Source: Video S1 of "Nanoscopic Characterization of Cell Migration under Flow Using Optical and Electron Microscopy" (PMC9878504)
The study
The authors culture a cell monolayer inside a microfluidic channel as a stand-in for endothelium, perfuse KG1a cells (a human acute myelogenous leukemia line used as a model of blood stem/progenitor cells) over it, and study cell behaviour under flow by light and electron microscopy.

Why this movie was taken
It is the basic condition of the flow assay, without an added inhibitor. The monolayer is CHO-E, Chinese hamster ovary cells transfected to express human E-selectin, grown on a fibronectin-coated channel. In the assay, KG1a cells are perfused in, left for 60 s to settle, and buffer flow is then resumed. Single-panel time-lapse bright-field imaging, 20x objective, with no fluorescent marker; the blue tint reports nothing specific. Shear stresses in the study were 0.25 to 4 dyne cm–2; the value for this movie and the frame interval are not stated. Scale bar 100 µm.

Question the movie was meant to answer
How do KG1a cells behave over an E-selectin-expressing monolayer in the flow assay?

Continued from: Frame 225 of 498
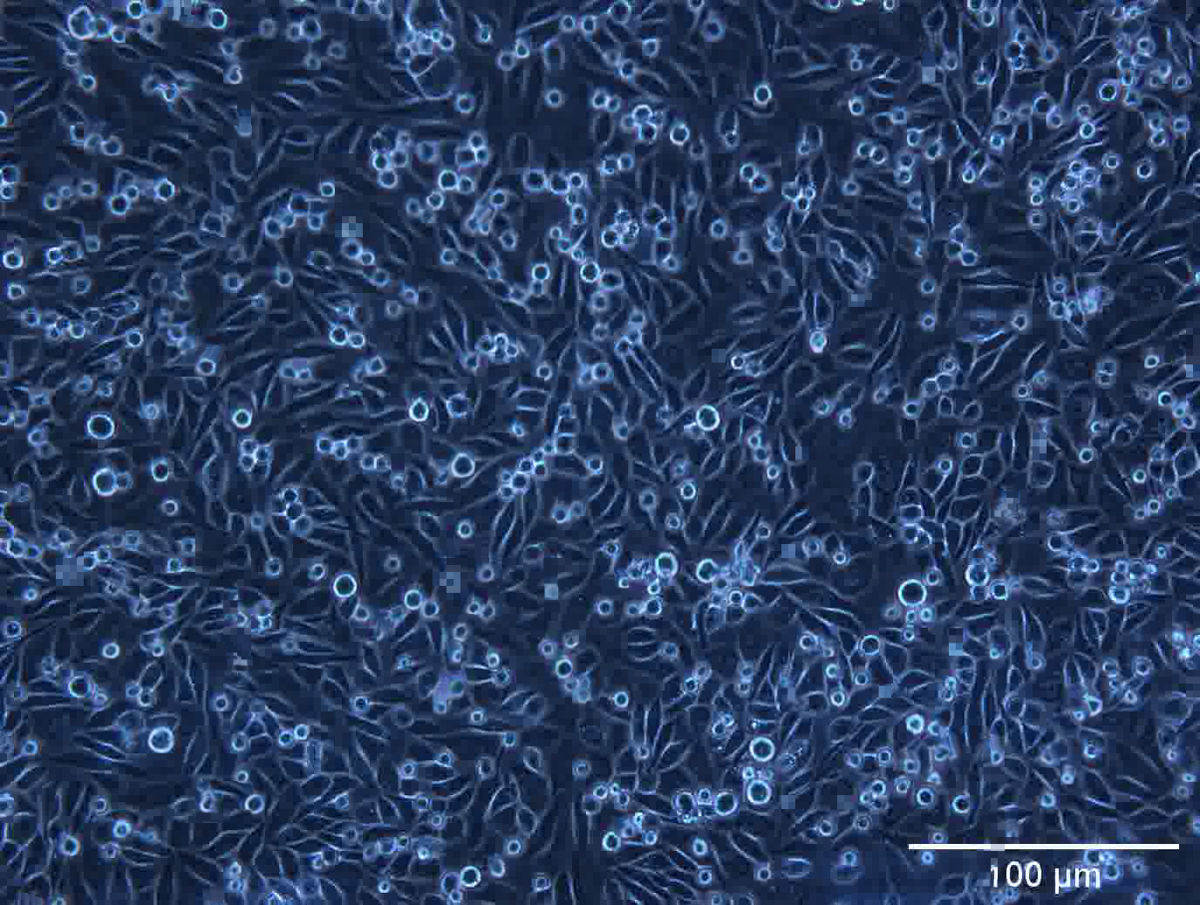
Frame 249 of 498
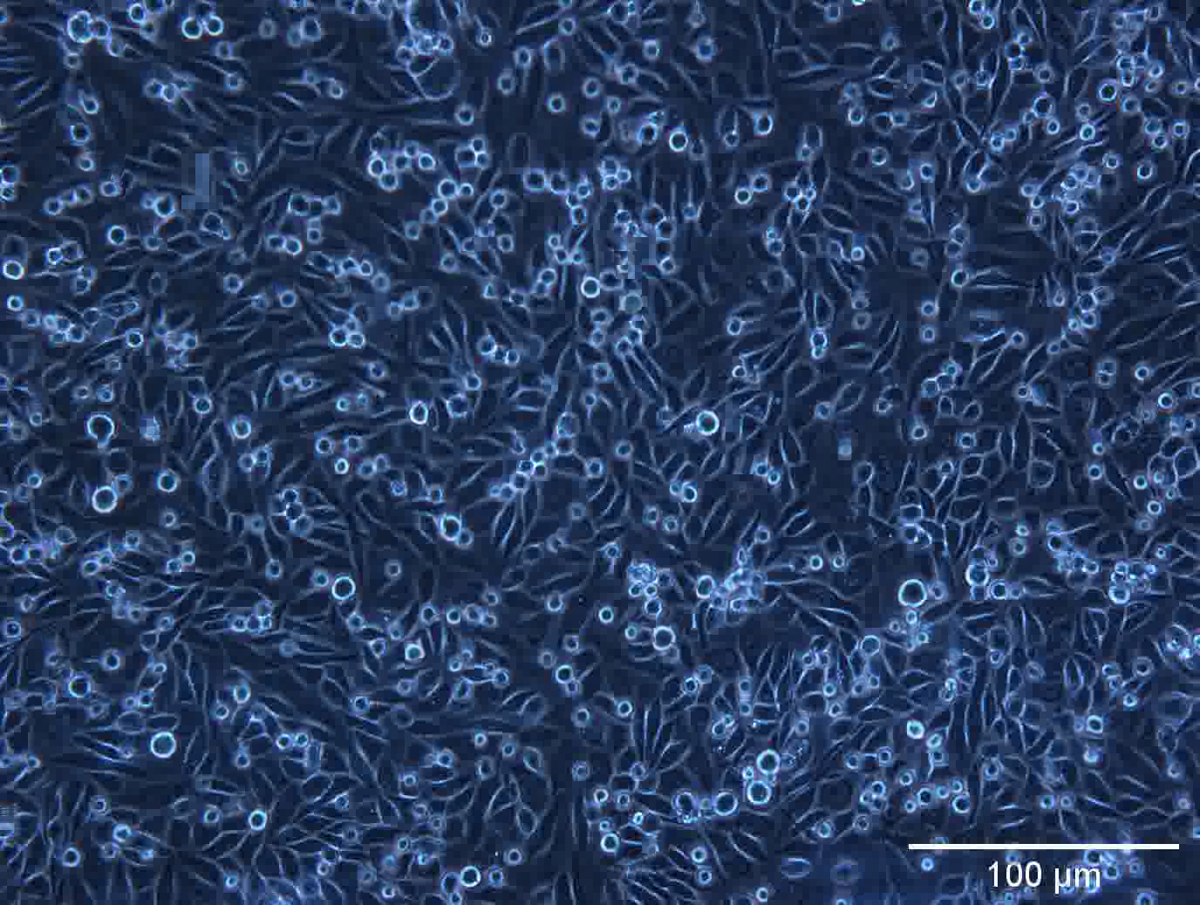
E-selectin is probably letting individual cells slip and be caught again, while many others creep. A large cell left of mid-field advances about 19 µm in the first half of the interval, nearly all in its first few frames, then only about 4 µm more, ending beside a smaller cell. New bonds could have braked it, but that neighbour could also be obstructing it or shielding it from flow.

A large cell among the small cells near mid-field first creeps about 5 µm, then appears about 17 µm farther downstream at mid-interval and creeps about 5 µm more. Compression briefly shows it in both places, so the slip's exact timing is uncertain. The small cells beside it hardly move, so they were not lastingly attached to it, and their own contacts with CHO-E probably hold them. The aggregate a little farther right also advances only about 4 µm.

The isolated cell right of mid-field now advances only about 2 µm with few cells touching it, so crowding is not needed for near-arrest. Several other large cells move about 4 to 11 µm, and none visibly spreads. Slowing therefore occurs without the shape change of firm, spread adhesion.

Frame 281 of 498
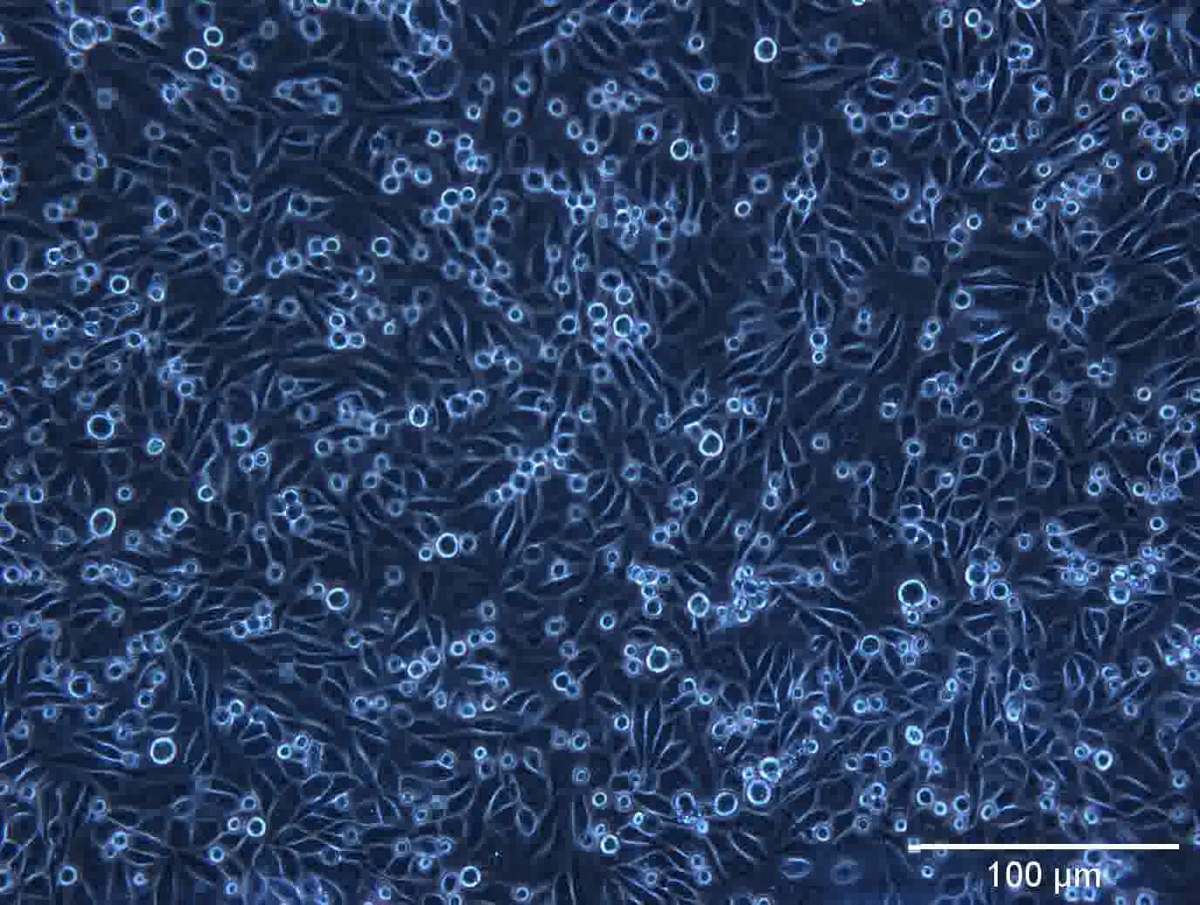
E-selectin is probably supporting steady rolling in some cells, not only bursts of slip and capture. A smaller round cell between the left-central and mid-field groups advances about 11 µm at a fairly even pace. Another nearby waits, then covers most of its 12 µm in the second half without a jump. A new large cell enters at the upstream edge and creeps about 12 µm in the last third. Such regular motion suggests that new leading bonds replace broken trailing ones at nearly the same rate.

The near-arrest I noted right of mid-field was temporary: that cell has now moved about 8 µm. Its apparent late jump coincides with compression refreshing the picture, so I would not call it a slip.

The larger left-central cell moves about 9 µm and now looks slightly oval. Drag could be stretching it against its bonds, or rolling could be turning a cell that was never quite spherical. Its neighbour remains round and fixed.

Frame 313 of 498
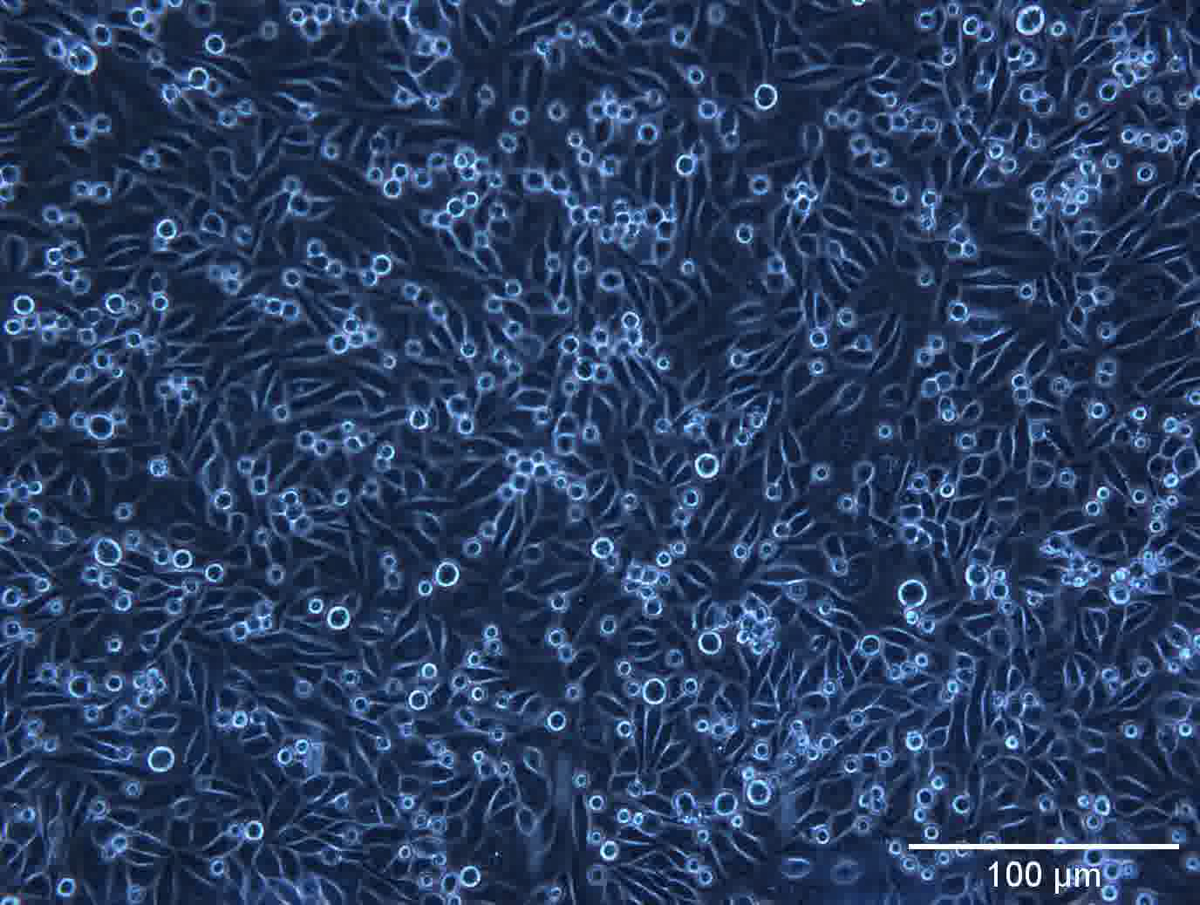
Rolling speed is probably being set locally by the bonds beneath each cell, since neighbouring cells now change pace in opposite ways. Two large cells near mid-field, one beside the compact aggregate, each move about 10 to 12 µm over the first two-thirds of the interval, then only about 2 µm. Over the same time, a left-central large cell keeps a steady pace, covering about 10 µm, and the isolated one right of mid-field speeds up slightly. A channel-wide fall in flow would slow them all, so local bond number, E-selectin density or shielding by neighbours fits better. Faint streaks along the flow axis suggest unbound cells are still racing past.

An upper large cell with few neighbours advances about 17 µm fairly evenly, supporting steady rolling without help from crowding. The aggregate does the opposite: it barely moves at first, then slides, making over half of its 14 µm or so in the last third. Its members stay together, so it was held, released and held again as a unit. The fixed large cells remain round and in place, their identity still unresolved.

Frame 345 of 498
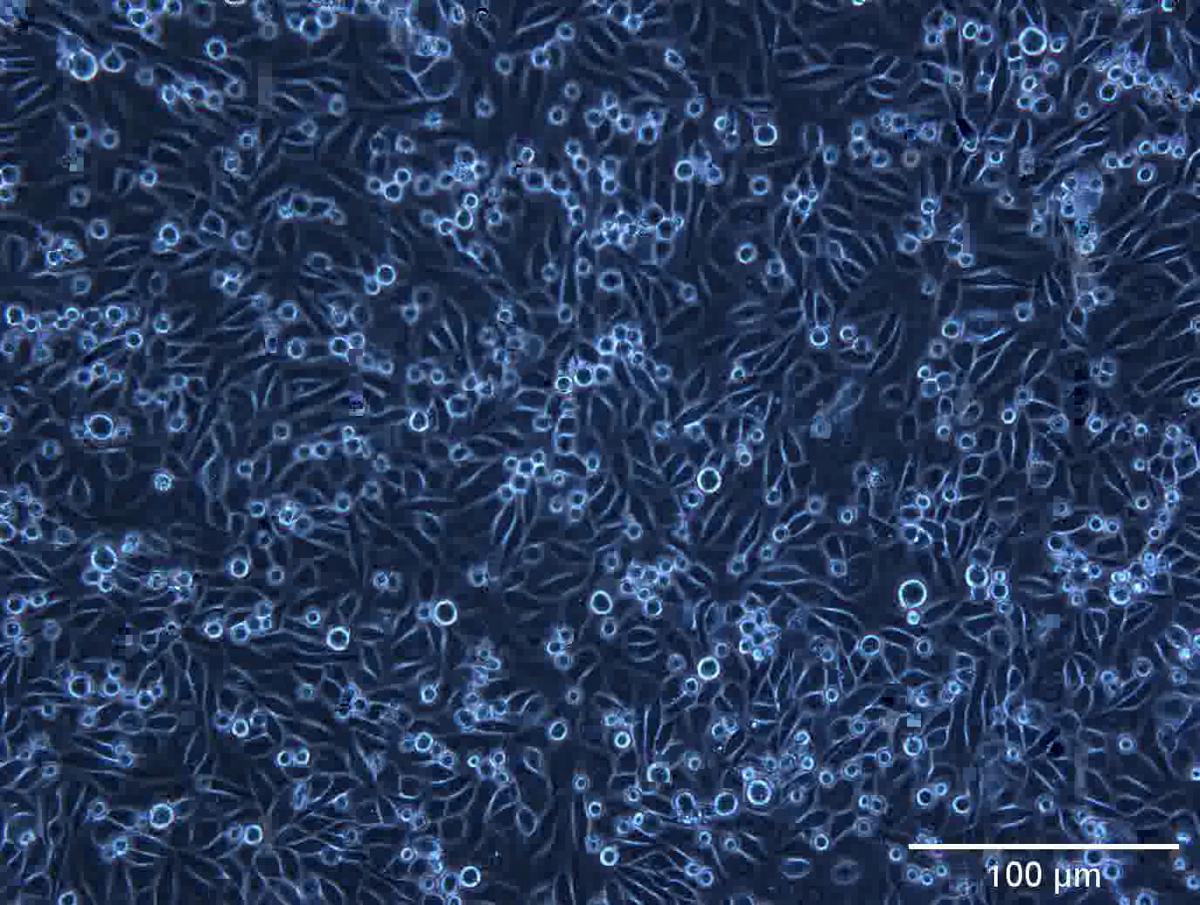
E-selectin bonds are probably being renewed at different rates beneath different cells, giving both sustained rolling and local braking. One large cell, low in mid-field, apparently rolls about 30 µm downstream at a fairly even pace without long stops, so substantial travel need not require a slip and recapture. Another, upstream of a group of small cells, covers about 17 µm in the first two-thirds, then only 3 to 4 µm as it comes alongside them. Added bonds could have braked it, but so could shielding or disturbed flow near the group.

Several others also slow late, yet the larger left-central cell, after creeping only about 4 µm, covers the same distance again in half the time. A drop in flow across the channel therefore does not explain the whole pattern.

Near the left edge, small cells now form a row across the flow, probably by catching up with slower neighbours. The fixed large cells remain round and unspread.

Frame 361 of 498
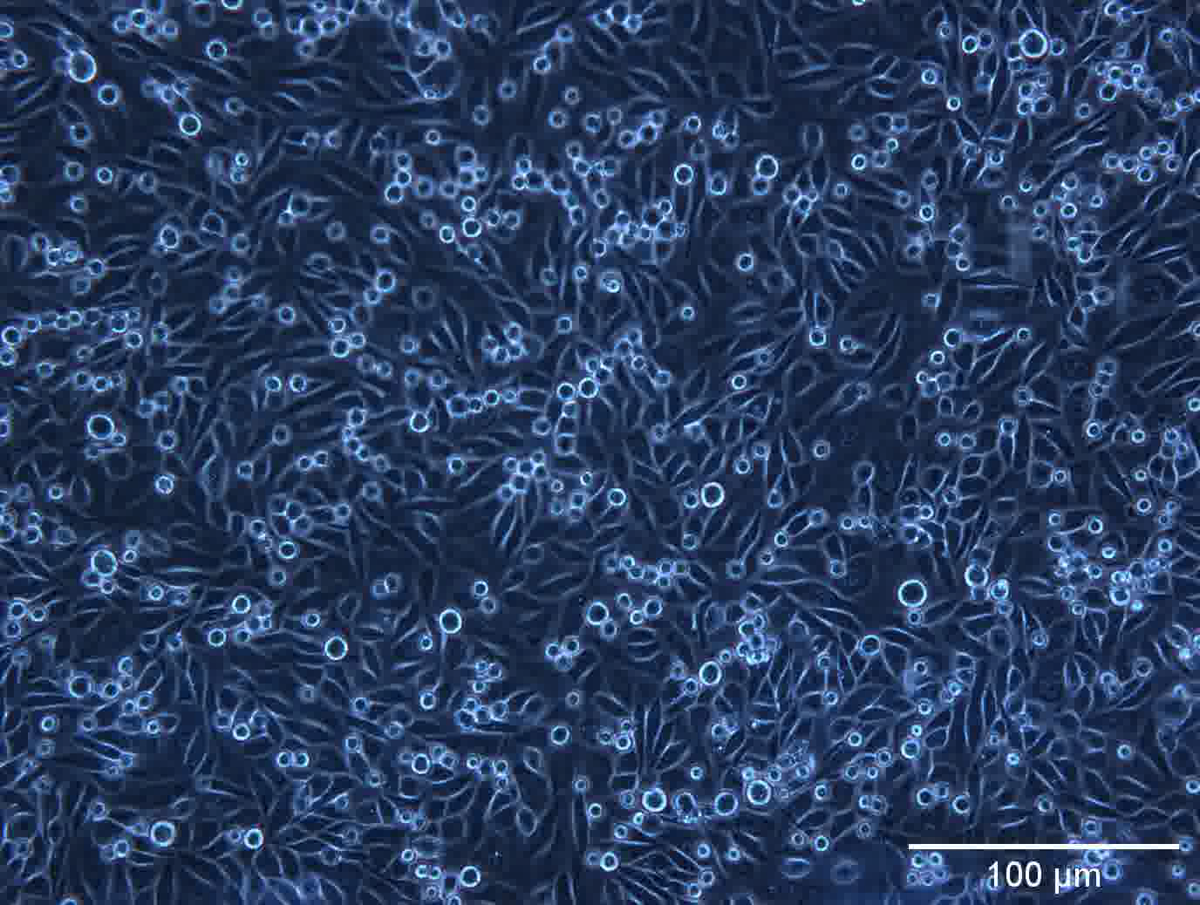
E-selectin bonds are probably still failing and re-forming independently beneath different cells, so one cell brakes while another gathers pace. The large, sparsely neighboured cell in the upper mid-field rolls about 12 µm downstream, roughly four-fifths of it in the first half, then slows. The isolated cell right of mid-field does the reverse, moving perhaps 1 µm early and about 4 µm later. This again argues against a channel-wide change in flow.

A left-central cell creeps about 2 µm, leaves its place, and is apparently held again about 11 µm farther on, beside a small group. Failure of several loaded bonds followed by recapture fits, but the neighbours could have helped stop it, and compression blurs the timing of the slip.

Most other mobile large cells advance only 2 to 6 µm. The row of small cells at the left edge barely moves, so crowded cells can hold against flow together, perhaps partly by sheltering one another. The fixed large cells remain round and unspread.

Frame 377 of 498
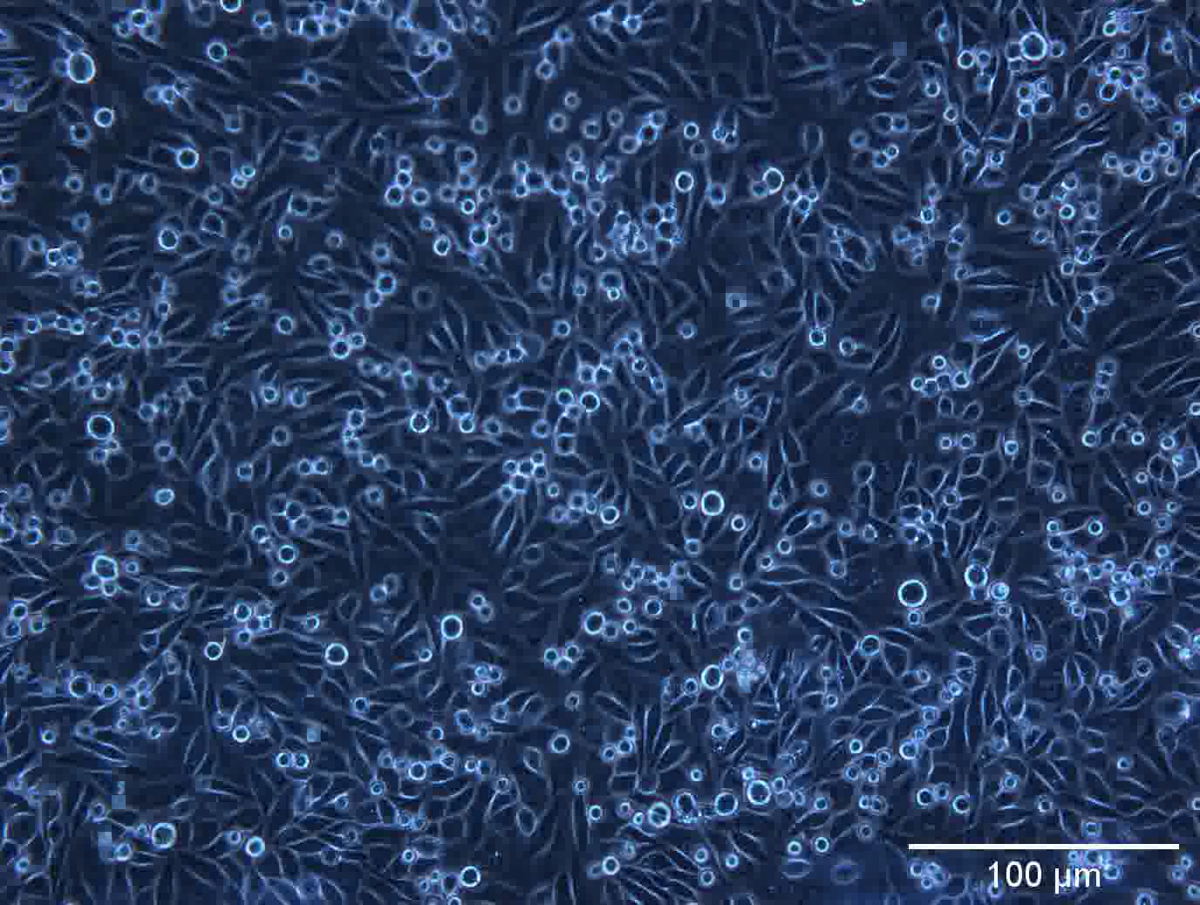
E-selectin is probably still holding most isolated cells in slow rolling, while the aggregate begins another slide. The compact group of small cells beside a large cell, low in mid-field, holds almost still until about the last third of the interval. Then it starts to move downstream and its leading side advances roughly 9 µm. Only one or two members stay distinct at the end, because moving cells blur under compression; the blur lies downstream of the old place, so the group probably slid rather than shedding its members. Shared contacts giving way together, as in its earlier slides, would fit.

The row at the left edge largely persists, so crowded cells can also stay held. A short row near mid-field loses definition, but blur there prevents calling it a break-up.

Several large cells advance about 3 to 7 µm, and one at the upper left about 13 µm. Its late jump coincides with the picture refreshing, so I would not call it a slip. A moving large cell low in mid-field now shows a line across it, perhaps a CHO-E border seen through it or an internal division feature. The fixed large cells remain round and unspread.

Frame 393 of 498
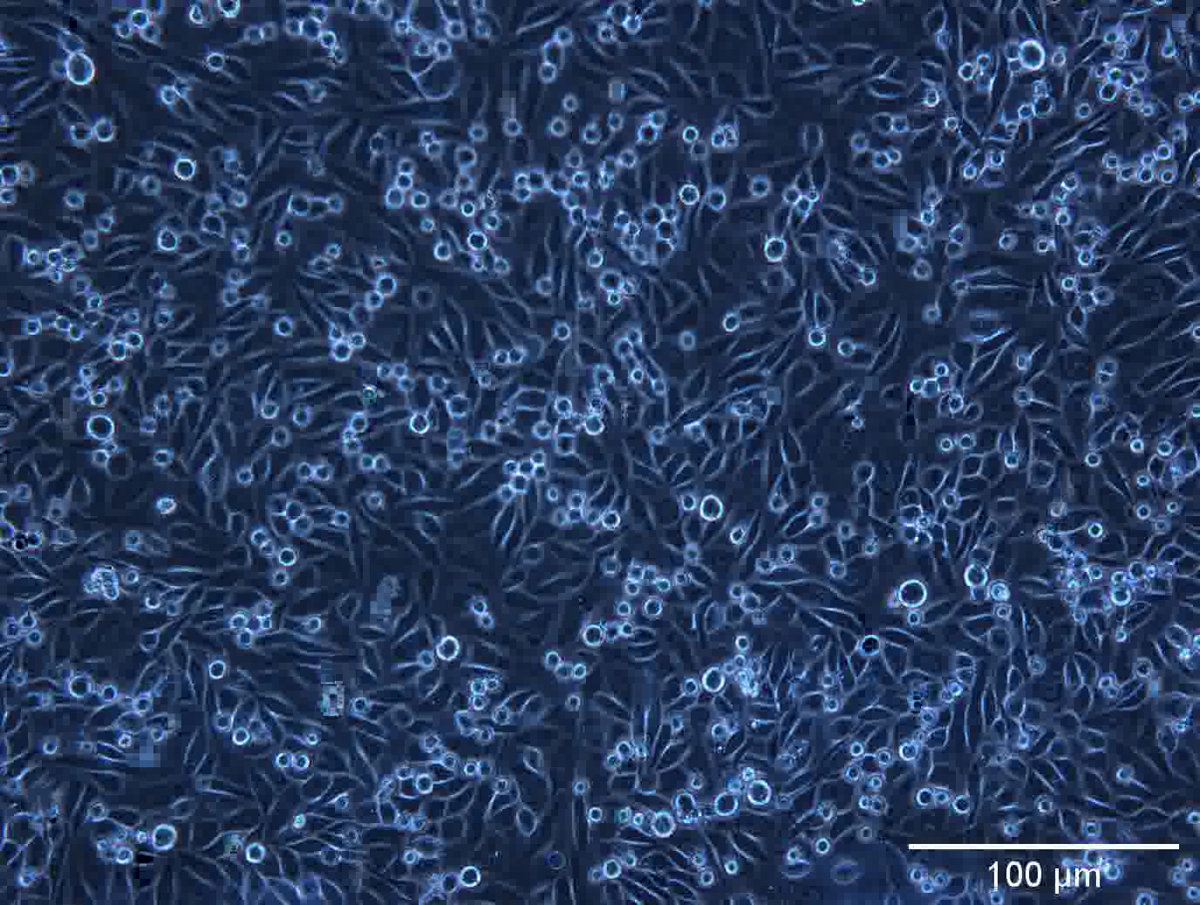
E-selectin bonds are probably failing beneath single cells with renewed capture downstream. In the upper field, right of centre, a large round cell apparently slips about 24 µm downstream in the first half of the interval, then moves only 2 µm more. It slows where few cells touch it, so new bonds forming under it explain the braking better than a collision does.

Below mid-field, a smaller, sparsely neighboured cell creeps about 5 µm, fastest at the end, then disappears between two frames. A faint smear shows midway along the flow axis, and in the following frame a faint round cell sits about 40 µm downstream and stays there, so it is probably the same one, caught again. Each broken bond loads those remaining, which could cause such a runaway failure. A large cell left of centre also accelerates, covering about 15 µm before compression hides its fate. Isolated cells lose their places too, so crowding is not required.

The aggregate low in mid-field comes back into focus slightly farther on, with most of its members still together beside the large cell, so its slide ended in renewed holding. Other large cells advance about 2 to 8 µm, while the fixed ones remain round and unspread.

